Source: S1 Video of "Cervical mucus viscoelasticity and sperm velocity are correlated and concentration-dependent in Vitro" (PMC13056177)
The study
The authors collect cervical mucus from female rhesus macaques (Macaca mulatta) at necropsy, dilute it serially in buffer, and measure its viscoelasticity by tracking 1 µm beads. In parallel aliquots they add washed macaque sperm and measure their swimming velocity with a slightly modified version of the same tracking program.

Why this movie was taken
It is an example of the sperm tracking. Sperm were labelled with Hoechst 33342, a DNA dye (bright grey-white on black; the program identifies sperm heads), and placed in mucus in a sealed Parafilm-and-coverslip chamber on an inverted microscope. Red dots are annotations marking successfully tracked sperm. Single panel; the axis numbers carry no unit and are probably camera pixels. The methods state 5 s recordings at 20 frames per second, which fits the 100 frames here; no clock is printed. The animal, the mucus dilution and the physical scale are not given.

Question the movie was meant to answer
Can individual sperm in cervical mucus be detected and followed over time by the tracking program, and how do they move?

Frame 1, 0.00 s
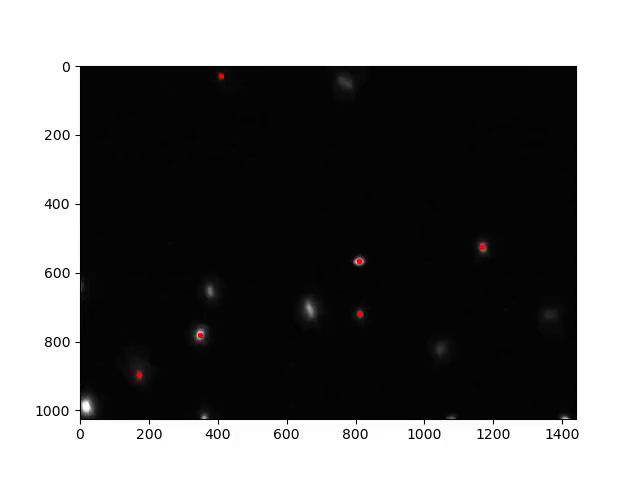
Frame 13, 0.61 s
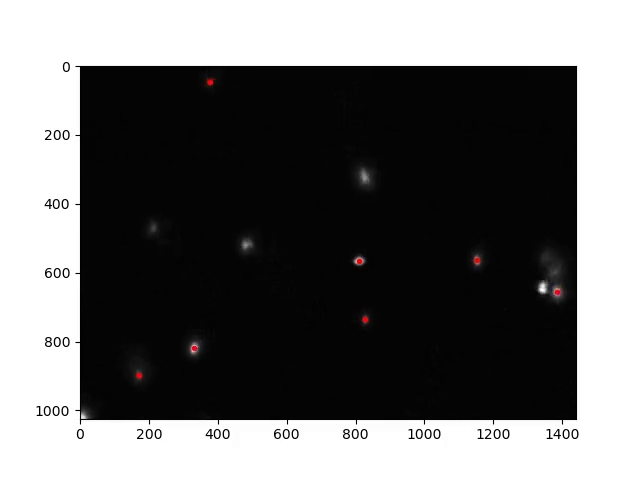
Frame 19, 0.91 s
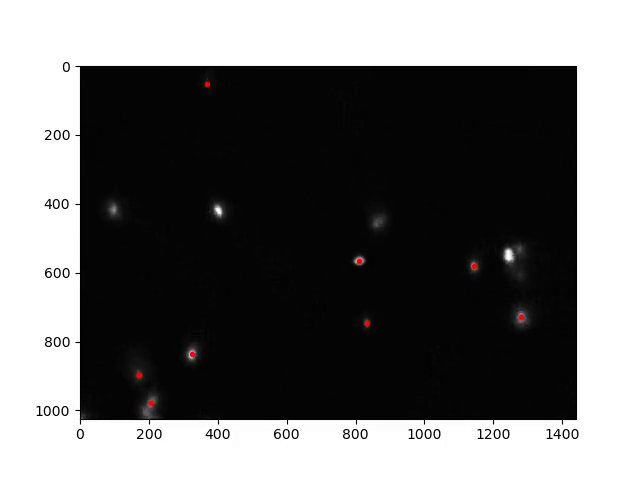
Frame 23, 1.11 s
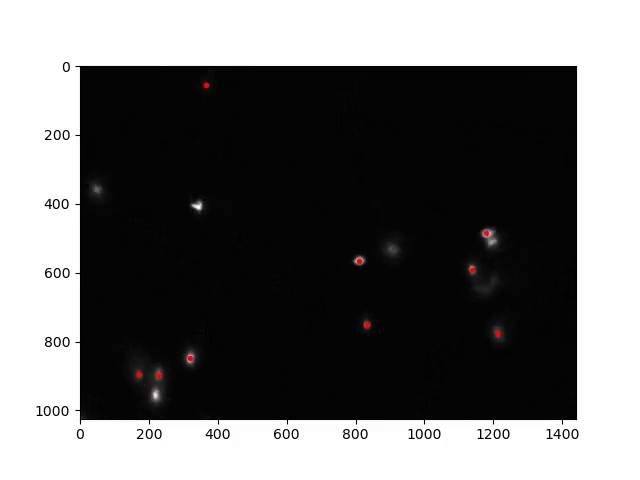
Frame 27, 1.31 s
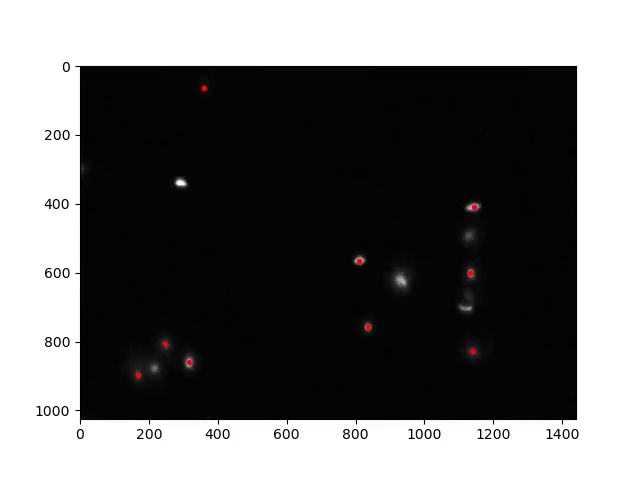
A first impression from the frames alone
The looper's change in swimming follows its arrival in the sharp focal plane, suggesting a rolling-to-planar switch, perhaps at a surface. Seen: from 0.00 to about 0.8 s this nucleus is mostly broad and varies in brightness while it progresses almost straight at roughly 400 axis units/s (my reading from the sheets). From about 0.9 s it is bright and sharp, and from 0.96 s it shows arcs and wide swings. It then reverses at about 1.7-2.1 s and loops. Later it mostly stays sharp, gaining only roughly 90 units/s between 3.5 and 5.0 s. Known: nearby walls and loss of rolling can make sperm swim in plane and curve. Inference: the cell may have reached the coverslip or a mucus interface and stopped rolling. The compact still cell is also sharp, which would fit a focal plane near glass, but focal height is not given.

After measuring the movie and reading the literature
Sperm comes into focus, then swims in place
One monkey sperm that was already swinging its head widely came into sharp focus, reversed and stopped making headway while its head kept moving fast, but four of five other sharply focused sperm swam straight, and the movie cannot show whether rolling stopped or a surface was reached.

The question is whether one rhesus sperm changed its swimming because it reached the focal plane, perhaps glass, and stopped rolling. Rolling, flagellum, height and glass position cannot be read here, so the proposed cause is untested.

What is seen, in this one cell, is a real sequence. The nucleus narrows from sigma about 13 to 7 axis units, changing near frame 16 and settling by frame 24. It then reverses near frame 39 and later gains mostly 110-140 units/s, a little above the first reader's 90. Sharpening precedes reversal, but the start of slowing cannot be dated (frame 22, range 9-30, p = 0.38). Identity holds through the crossing at frames 60-63 by step continuity, whereas the authors' red dot jumps to the other cell.

Two measurements alter the reading. The cell was already swinging widely while blurred: net/path about 0.7, against at least 0.86 in 8 of 8 other clean, equally blurred cells. At intermediate blur 3 of 8 cells overlap its range, so it is not unique. And its head kept moving fast, dipping during sharpening and then rising, while progress collapsed. This resembles hyperactivation-like swimming, an inference.

Sharp focus alone is not sufficient: 4 of 5 other sharp cells swam straight, and the fifth, also swinging, progressed along a curve for about two seconds before turning. A newcomer passed close by in focus and continued. Against this reading, net/path fell further after sharpening, both wide-swinging sharp cells lie in the focal plane, and with the looper included net speed does fall with sharpness (rho 0.39). Depth therefore remains a possible trigger, which I put at about 25%.

The flicker test fails its control. Flicker is lower in focus in other cells too (rho 0.59, 40 windows), bright pixels clip, and flicker persists during looping. In mouse sperm, non-rolling cells also flicker.

The paper does not report this. I viewed all three figures and read all three supplements; the text has no mention of looping, surfaces or rolling. The nearest known result is repeated behavioural switching in human sperm, with rolling-dependent circling in bull sperm in viscoelastic fluid. What is left is one apparent rhesus example in cervical mucus, from one movie. Recording at 100 frames/s or faster with calibrated depth would decide between the readings.

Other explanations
1. Surface or interface contact stops rolling, the first reader's idea (about 25%).
- For: order of sharpening and reversal; both wide-swinging sharp cells are in one focal plane.
- Against: 4 of 5 other sharp cells go straight; flicker falls with focus in other cells too and persists in the looper; still or slowly drifting heads show widths of about 7 to 15, so no single glass plane is marked, with red dots biasing those widths.
- Rolling near 9 Hz, as measured in bull sperm, lies at the 10 Hz sampling limit; the decisive test cannot be run.

2. Local mucus structure or tethering (about 18%).
- For: slow drift with lively head motion.
- Against: it still translates, and others cross the region normally. Mucus is not imaged.

3. Identity swap (about 7%).
- For: two crossings, and the authors' marker swaps.
- Against: the main change at f17-47 precedes both; steps match through the second.

4. Not exclusive: arcs visible only in focus. Likely true of the arcs (sharp straight cells reach elongation 1.5-2.2); it does not explain lost headway.

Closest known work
Nearest: PMC6736438 (opened). Free-swimming human sperm switch repeatedly between progressive, transitional and hyperactivated-like behaviour, 6.4 switches/min, about 90% of control cells. Same: a switch within seconds in one cell. Differs: human, capacitated, saline. Left as new: one apparent example in rhesus sperm in cervical mucus.

PMC13187331 (opened): hyperactivated bull sperm in a mucus-like polymer alternate between non-rolling circling and rolling wandering. Differs: bull, caffeine, rolling resolved.

PMC8387022 (opened): viscosity and viscoelasticity reversibly suppress rolling and turn progressive bull sperm into circlers. This is the proposed mechanism, with rolling measured.

PMC4354980 (opened): sparse rolling turns mouse sperm abruptly; non-rolling cells still flicker, so flicker is not a reliable roll readout.

PMC4667638 (opened): bull and human sperm within 1 µm of glass swim planar but straighter; in bull sperm head displacement falls. That is unlike this looper.

Searches for macaque sperm gave no such switch; they cover open-access titles and abstracts only.

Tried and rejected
- Flicker as a roll signal: clipping at 251, 20 frames/s, and the same trend in other cells.
- Spectral peaks (about 8 Hz early, 7 Hz late): may be aliased.
- Onset time of slowing: not resolved, so no lag between focus and slowing is claimed.
- Identity swap at f60-63: rejected for the cell, confirmed for the red marker.
- Automatic trace of cell 12 in a check latched onto a drifting cell and was discarded; positions chosen by hand from a check were used in a check, less sure after f68.
- Stage drift: one immotile head moved about 8 units over f1-88.
- Earlier statement that the looper swung more than every blurred cell: narrowed to 8 clean cells. Track 21 in f7-26 (lin 0.72-0.79) lies in a merged cluster and was left out; cells 2, 8 and 12 at intermediate blur overlap the looper's range.
- Depth or a surface from width alone: no z calibration, scale or sign of defocus.

